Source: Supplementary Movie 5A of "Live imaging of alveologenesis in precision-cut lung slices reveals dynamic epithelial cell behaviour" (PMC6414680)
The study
The authors cut 300 µm slices from the lungs of young mice, keep them alive in culture and film them for hours, to study how alveoli, the gas-exchanging air sacs, form after birth.

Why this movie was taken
It is part of the basic description of untreated tissue. The slice is from a C57BL/6 mouse at postnatal day 3. EpCAM-FITC antibody (green) labels the surface of epithelial cells; SiR-DNA (magenta) labels all cell nuclei, so nuclei without green around them may belong to other cell types. Images are widefield (40x), sharpened by deconvolution. Stacks of 11 planes, 1 µm apart, were taken every 15 min; the frame with x, y and z axes suggests a volume view, but this is not stated for this movie. Single panel, about 328 by 180 µm, axes in µm. The printed clock (h:min:s) runs from 0:00:00 to 12:45:00. Labels a1 to a6 mark airspaces; the arrows and cyan circles are the authors' marks on places of interest, not structures.

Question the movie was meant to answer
What do epithelial cells and the airspaces around them do over about 13 h, and does this differ between the marked places?

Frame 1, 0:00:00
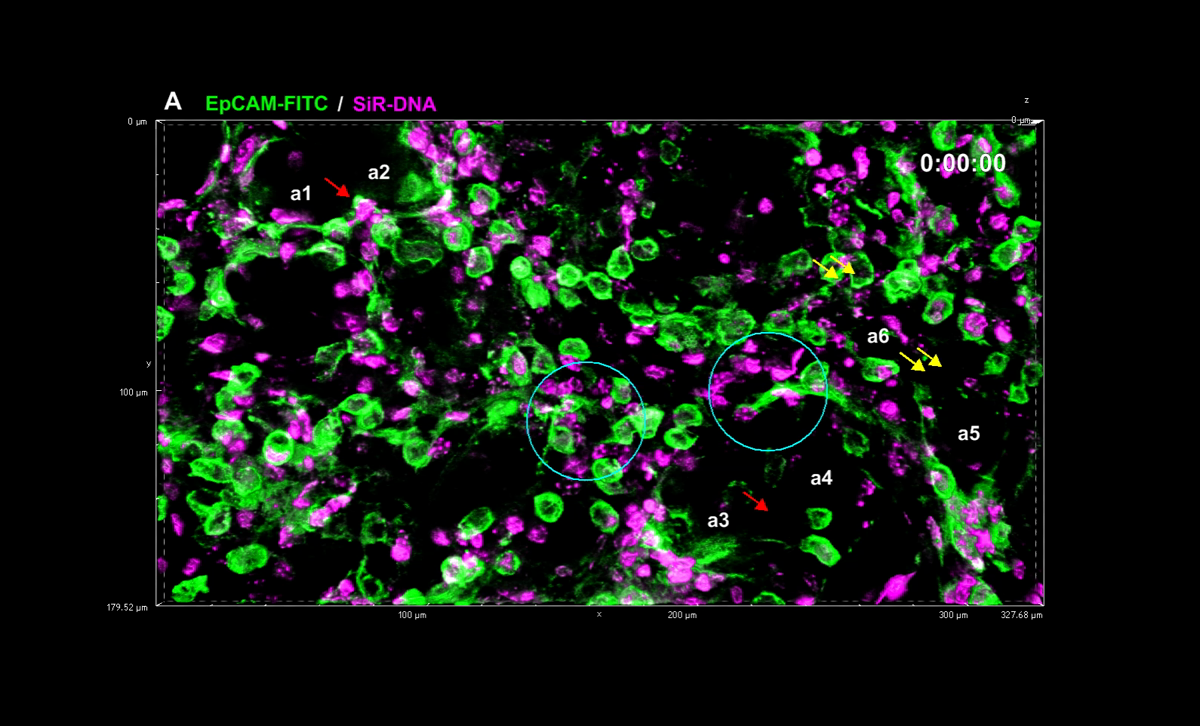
The tissue is a newborn mouse lung at the start of alveolar formation. In the classical model, wide, simple airspaces are now subdivided by new walls called secondary septa; a later live-imaging study of lung slices argues instead that alveoli balloon outward through mesenchymal rings (PMC11949025). In the intact lung, cuboidal type 2 epithelial cells make surfactant and renew the epithelium, while very flat type 1 cells cover most of the gas-exchange surface. Beneath them lie myofibroblasts, matrix and capillaries. The slice keeps these neighbours together but loses breathing and blood flow, so the movie asks how far epithelial cells still move, change shape and remodel airspaces on their own local cues.

At the start, many EpCAM-positive cells are compact and about 10 µm across, single or in clusters along the walls; they are probably type 2 cells or their precursors, though EpCAM alone cannot prove this. Others are stretched: thin epithelial strands line the wall below a1 and a2, and an elongated cell process extends through the right circle, whereas the left circle holds a looser group of rounded cells and nuclei. A small, nucleus-rich projection capped by EpCAM stands between a1 and a2, but little wall separates a3 from a4, although one could lie outside the 11 planes. Nuclei lacking EpCAM probably include mesenchymal, endothelial and immune cells; the smallest DNA-positive bodies may be fragments of dying or cut cells.

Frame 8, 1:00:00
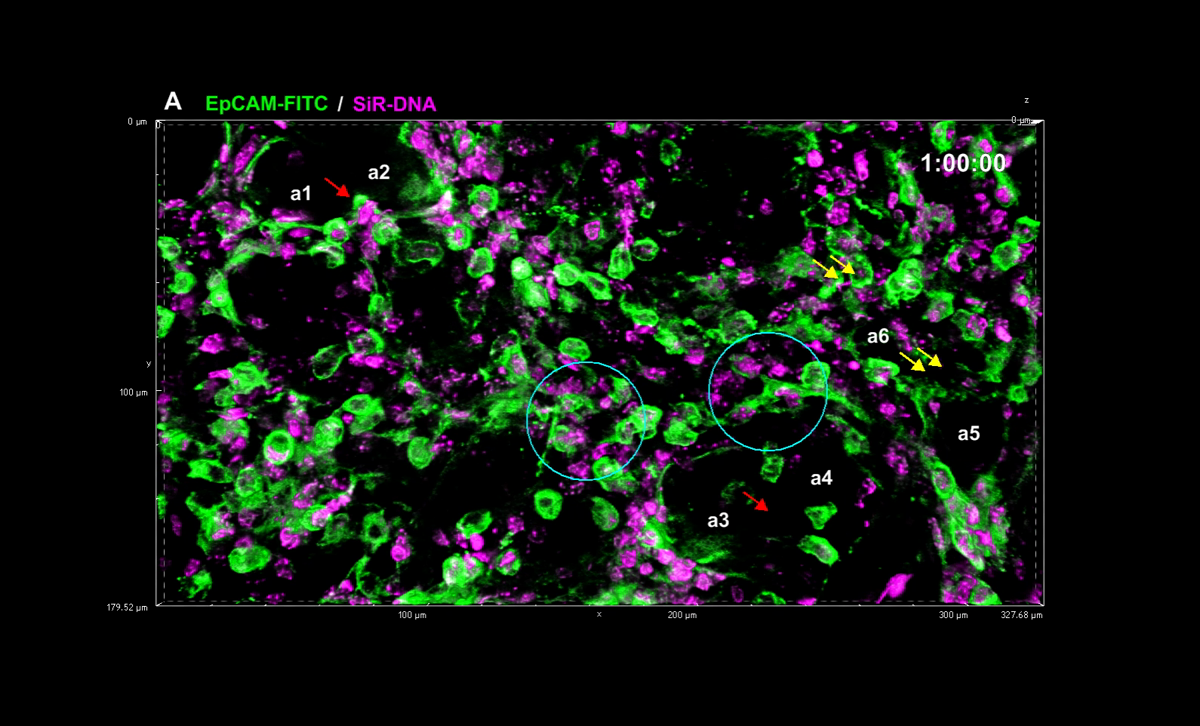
The epithelium is remodelling locally while most of the tissue holds its layout. The clearest change is between a5 and a6, where an EpCAM-positive strand that was barely visible becomes a thin process with a frayed tip by 15 min, then a broader, branched one reaching toward the lower yellow arrows. This probably reflects an epithelial cell spreading along the wall by actin-driven protrusion. A smaller epithelial patch also strengthens at the upper arrows.

In the right circle, the elongated epithelial process persists beside its rounded neighbour but looks fainter and more diffuse, with no net advance. The projection between a1 and a2 holds its place, and no wall yet divides a3 from a4. A fine EpCAM line sharpens along their upper margin as the epithelium below a3 fades, so slight settling through the imaged depth could explain part of this, and part of the a5–a6 change.

Many nuclei now look grainier, with more small DNA-positive bodies; dye redistribution or cell damage are both possible.

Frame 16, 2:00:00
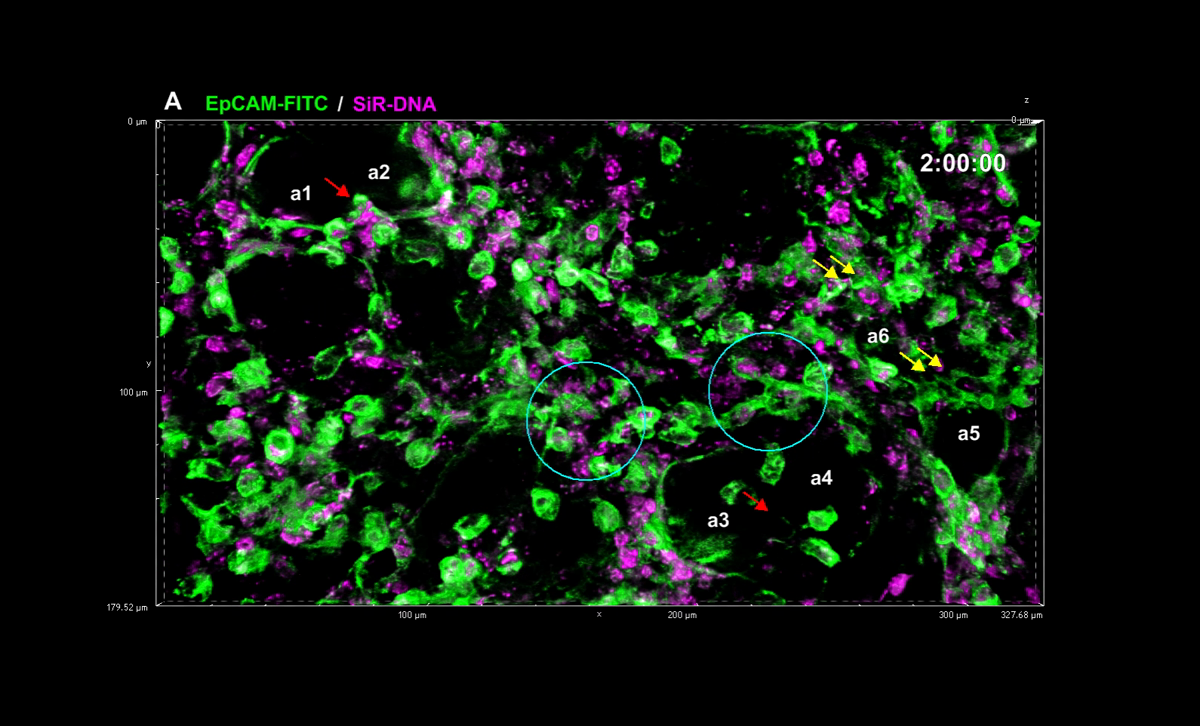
The epithelium between a5 and a6 is becoming a continuous boundary, and it grows from both ends. The branched process near the lower arrows thickens into a tuft while epithelial cells on the opposite wall send thin extensions toward it. EpCAM-positive pieces fill the middle mainly between 1:00 and 1:30, and by 2:00 they meet in a lattice bounding the top of a5. Growth from two sides fits epithelial cells extending protrusions and meeting neighbours, probably through actin-driven spreading and cadherin contacts. A thin lining also begins to show along the right wall of a5 by 1:45–2:00. This is not yet proof of a septum, since the movie does not show the mesenchyme, matrix or capillary core one would need.

Near the upper arrows, epithelial cells also join into a broader patch. In the right circle the forked process broadens, its EpCAM-positive area rising from about 220 to 300 µm². The projection between a1 and a2 barely moves. No wall divides a3 from a4, although a rounded EpCAM-positive cell becomes distinct near the arrow and faint EpCAM-positive fragments appear below it from 1:45.

EpCAM coverage also rises slightly in unmarked tissue, so settling through the imaged depth or antibody penetration may add to the apparent growth.

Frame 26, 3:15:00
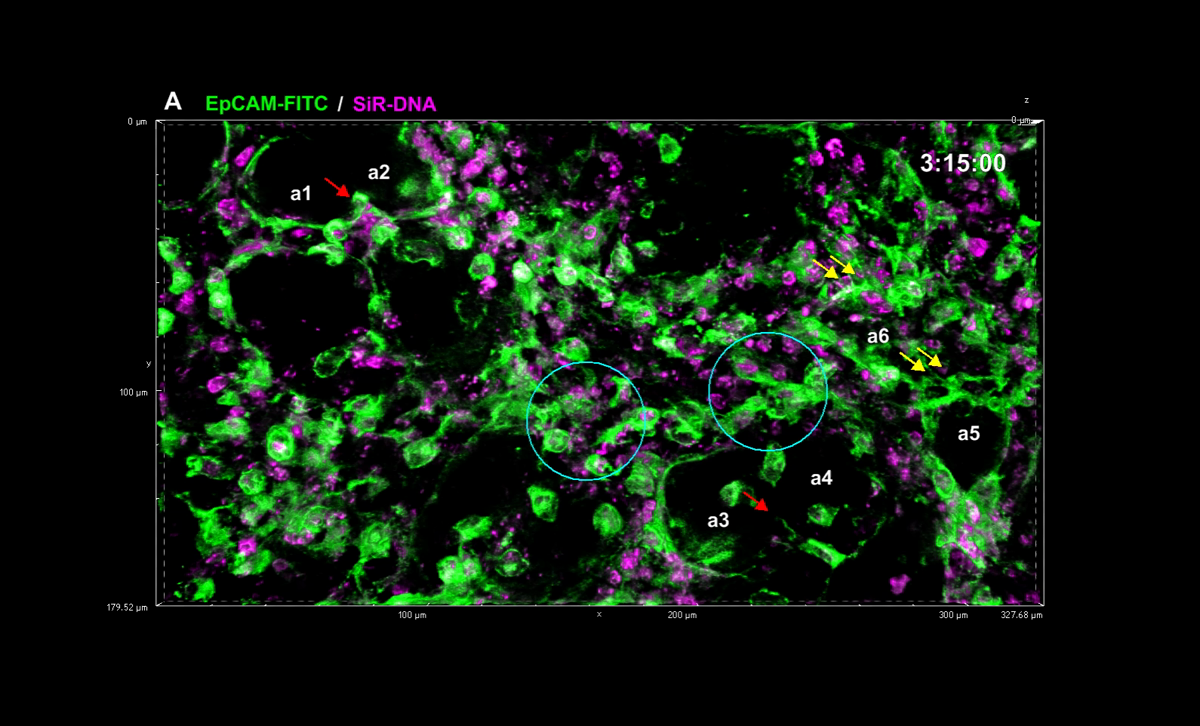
The epithelium is shifting from exploratory protrusions to thicker, connected strands. Between a5 and a6, the fine lattice condenses by 2:45 into a branched, star-shaped body, then into a broad band along the top of a5; its thin side branches give way to a few stout arms. This fits protrusions being stabilised by adhesion to matrix and neighbouring cells, with actomyosin tension pulling the strands taut. A thin epithelial lining now follows nearly the whole right wall of a5 as well.

In the left circle, formerly separate rounded cells now form an elongated chain toward the circle's right edge, suggesting local migration or spreading into contact. In the right circle the arms of the forked process thicken and fill in, with about a third more EpCAM-positive area than at 2:00.

Between a3 and a4, scattered EpCAM-positive fragments become an almost unbroken strand about 11 µm long by 3:15, running from beside the lower epithelial cell, which flattens, toward the red arrow; another strand extends from that cell's other end. This could be the start of a boundary, or an existing wall entering the imaged depth. The a1–a2 projection becomes more tapered as its nuclei sit lower beneath the EpCAM-positive tip, and it lengthens by no more than about 1 µm.

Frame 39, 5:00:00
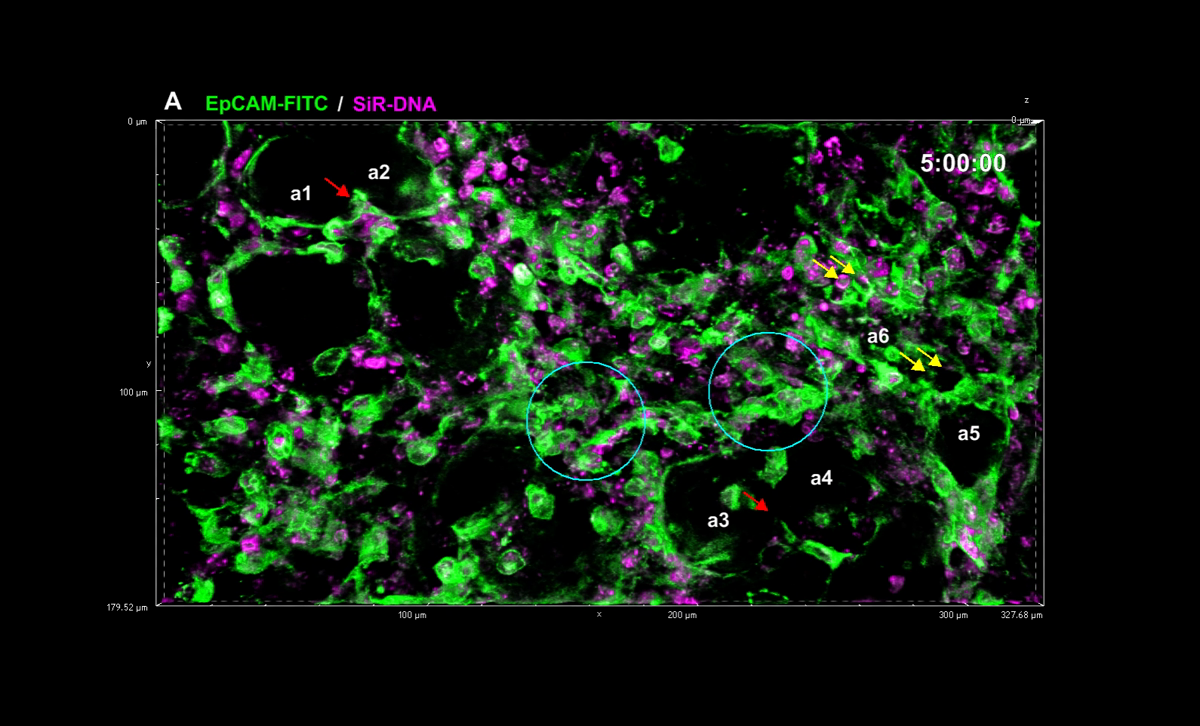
The epithelium is now gathering into multicellular cords, and its contacts thicken while staying dynamic. The left circle's chain joins the cells beyond its edge, making an almost continuous cord toward the right circle, where the cluster thickens and its separate processes merge into a broad band. This fits cells crawling or spreading into contact and strengthening cadherin junctions.

Between a5 and a6, the strand opens into loops around 4:00–4:15, with an upper and a lower arm. The loops then close, so that by 5:00 a single band spans the top of a5, thickest over its centre and right, and still joined to the right-wall lining. Cells filling the gap between the two arms, or the arms being drawn together by actomyosin, could both do this. At the upper arrows, the epithelial patch becomes perforated from about 4:15, with loops of epithelium around dark gaps, showing loosening as well as joining.

The strand pointing to the red arrow beside a4 thickens, while a rounded epithelial cell inside the airspace fades, perhaps leaving the imaged depth or dying. The a1–a2 projection keeps its base, but its EpCAM-positive tip now stands 1–2 µm farther into the airspace than at the start. The upper part of the a3–a4 space remains open.

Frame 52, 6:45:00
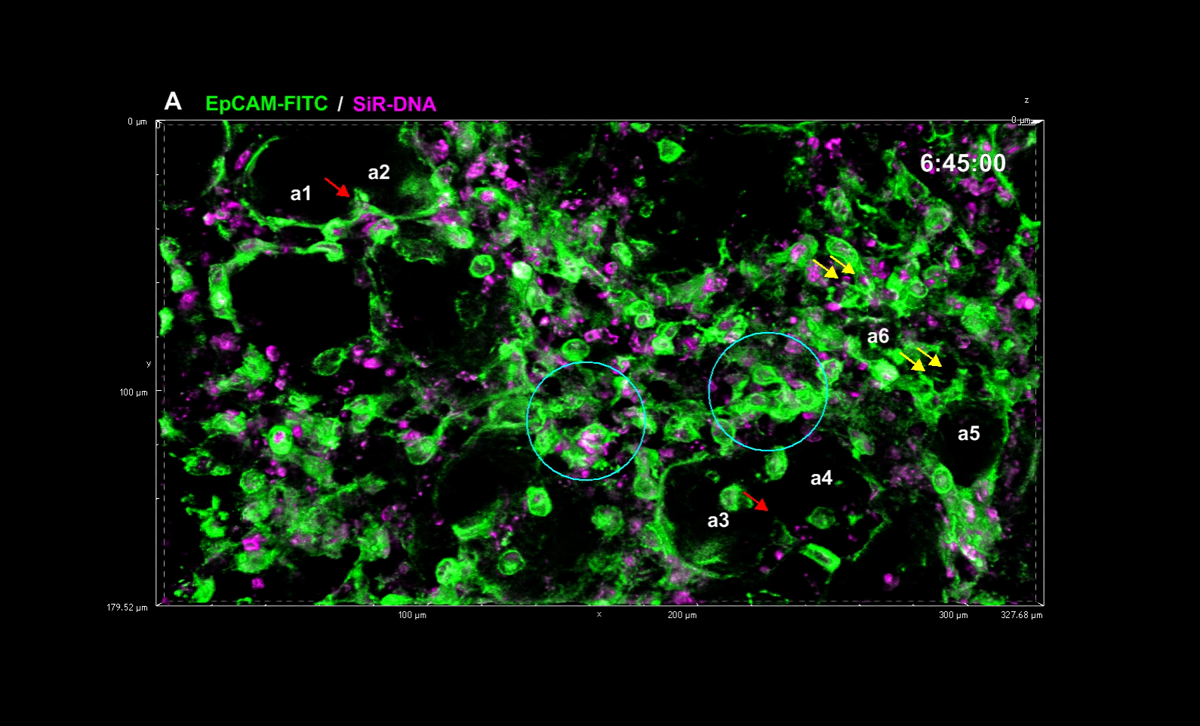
The epithelial cords are being rearranged rather than steadily extended. The left circle's cells gather into a compact, rounded cluster with bright nuclei, and the cord that had run toward the right circle thins into separate cells. The right circle's cells stay packed, with clearer individual outlines. Clustering probably reflects cadherin adhesion plus cortical actomyosin tension, which can also pull weak bridges apart.

Between a5 and a6, the epithelium still bridges the top of a5 until about 6:00, then opens right of centre: by 6:45 a narrow gap separates a larger left-hand mass from a dense right-hand one. The ends and the right-wall lining stay in place while the bridge gives way, which fits tension breaking or retracting its thinnest part. Near the upper arrows, an elongated epithelial cell becomes sharply outlined and stays joined to the patch below.

Below a4, the stretched epithelial cell shortens into a compact block, but the strand beside it toward the red arrow persists along its length and spreads at its base; it does not reach the upper wall, so a3 and a4 remain open to each other. The rounded cell in a4 reappears, making its earlier fading more likely a depth change than death. The a1–a2 projection keeps its base, while its tip begins to fray.

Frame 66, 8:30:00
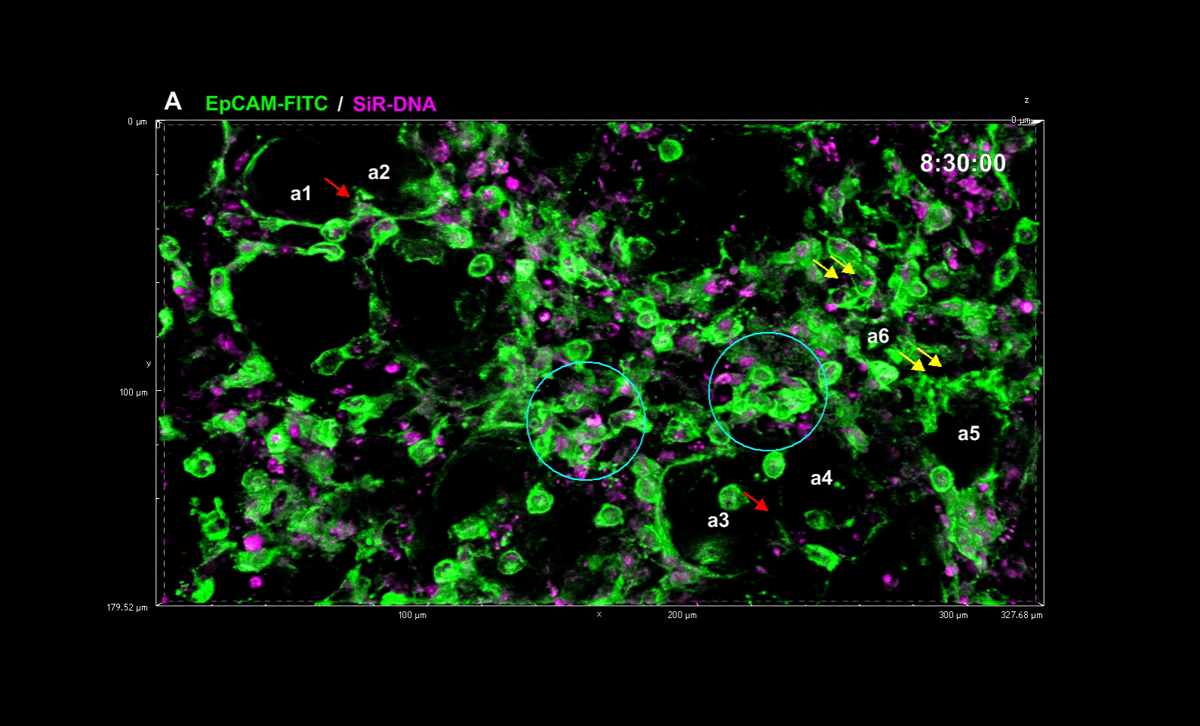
The epithelium rebuilds the boundary between a5 and a6 while loosening elsewhere. The masses on both sides of the gap above a5 send processes toward each other from about 7:00, and by 8:30 an irregular strand again spans the top of a5. Closure of the gap fits renewed actin-driven protrusion, with the route probably kept by matrix or an underlying wall. At the same time the lining along the right wall of a5 becomes broken and faint, so one stretch is lost as another is restored.

At the upper arrows, the epithelial patch splits from about 7:30. Its right-hand cells separate as a cluster, while the elongated cell and a curved process below it border a widening gap. This could be a small airspace opening, or cells parting within the imaged depth.

The right circle's cells stay tightly packed. The left circle's cluster also holds together, with clearer cell outlines and bright EpCAM-negative nuclei moving among its cells. Below a4, a curved side strand fades, but the main strand toward the red arrow remains, and from 8:15 a thin fragment appears above it, just below the rounded cell near the upper wall. A gap still separates the two, so a3 and a4 stay connected. The a1–a2 projection holds its base, with a frayed tip.

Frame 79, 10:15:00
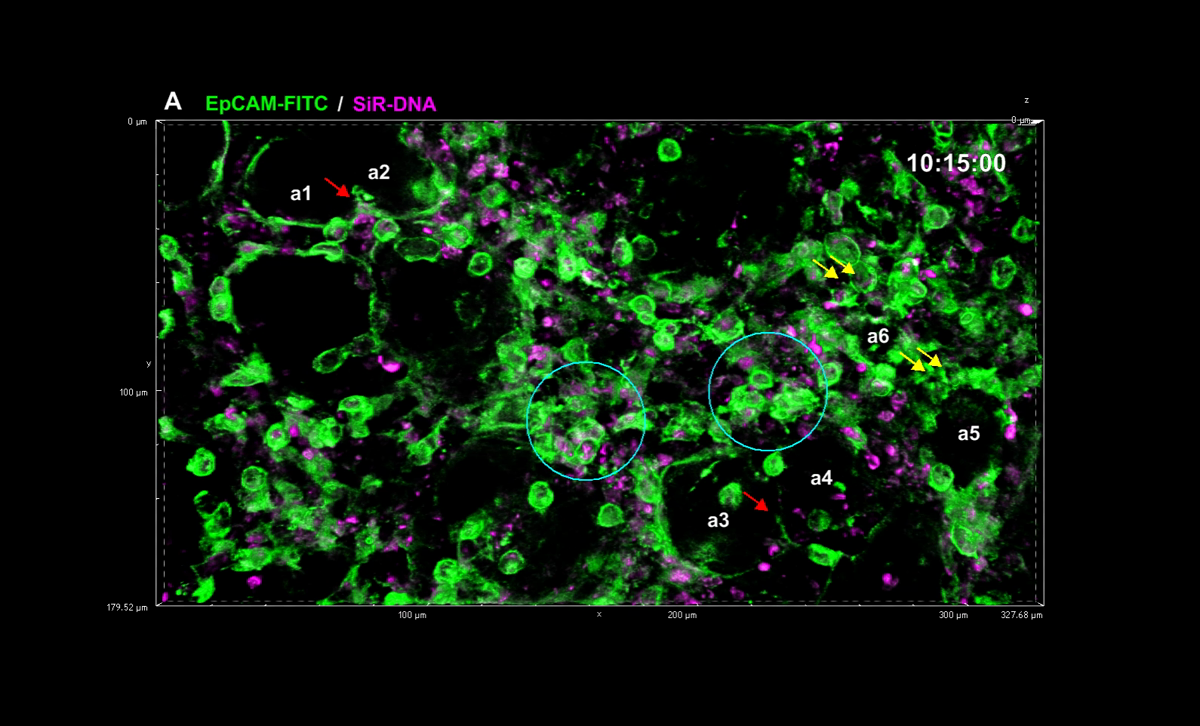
The a5–a6 boundary is now being consolidated rather than extended. The epithelium above a5 gathers into an arch by 9:15, then flattens into a thicker band along the right of the airspace's top by 10:15, while the arm running down its left side thins. This probably reflects actomyosin tension reinforcing some attachments as others release. The right-wall lining is at its most broken around 9:15–9:30 and then starts to recover.

EpCAM-negative cells become more prominent around a5: elongated nuclei appear in the wall toward a4 around 9:00–9:30, followed by rounder, ring-like ones, and a bright elongated nucleus lies against the right wall from 9:45. These could be migrating immune or mesenchymal cells, or cells entering the imaged depth; DNA staining alone cannot identify them.

A narrow cleft partly divides the right circle's cluster from about 9:30, but its total EpCAM-positive area does not change, so the cells remain packed; the left circle's cluster also stays together with rounded cells clearer inside it. At the upper arrows the elongated cell rounds up. Beside a4, the strand toward the red arrow sharpens, and by 10:15 fragments above it line up toward the upper wall, the closest a3 and a4 come to being divided, although gaps remain. The a1–a2 projection now ends in a thin, hooked tip 2–3 µm farther into the airspace than at the start.

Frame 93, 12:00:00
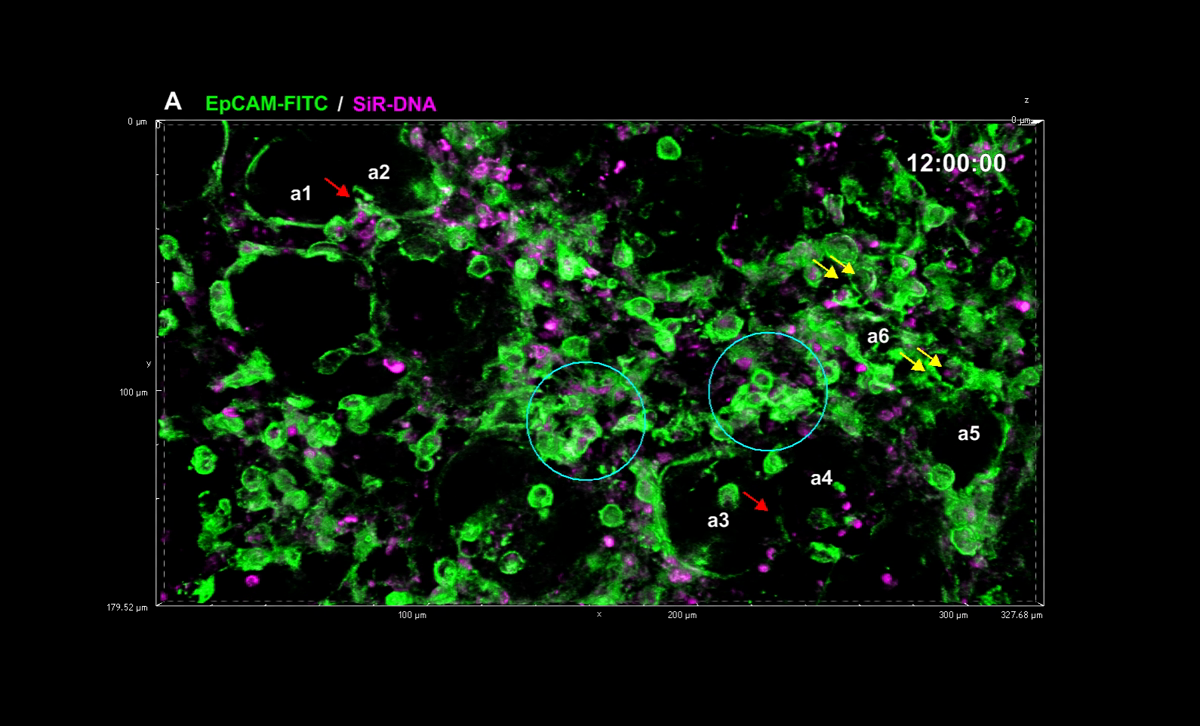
The epithelium lines a5 more completely again, although the boundary with a6 is still not sealed. The thick band at the top right of a5 stays in place, and the lining below it on the right wall, broken earlier, becomes continuous and thicker by 12:00. Its return along the same line suggests a cell spreading again on an existing support, though settling through the imaged depth could contribute. To the left, the boundary becomes patchier, with only fine processes reaching toward the lower arrows.

The EpCAM-negative nuclei between a4 and a5 change shape and position, brighten as a pair around 11:00, then fade by 12:00; the one on the right wall of a5 also dims. This favours mobile, perhaps immune, cells over fixed wall cells, though depth changes remain possible. More small DNA-positive bodies gather within a4, perhaps dying or shed cells.

Both circles' cells remain in dense clusters, the left one reaching its greatest EpCAM-positive area around 11:00. Beside a4, the lower strand toward the red arrow persists at full length, while the fragments above it fade and flicker, so the line across the a3–a4 space stays incomplete. The a1–a2 projection keeps its thin, extended tip.

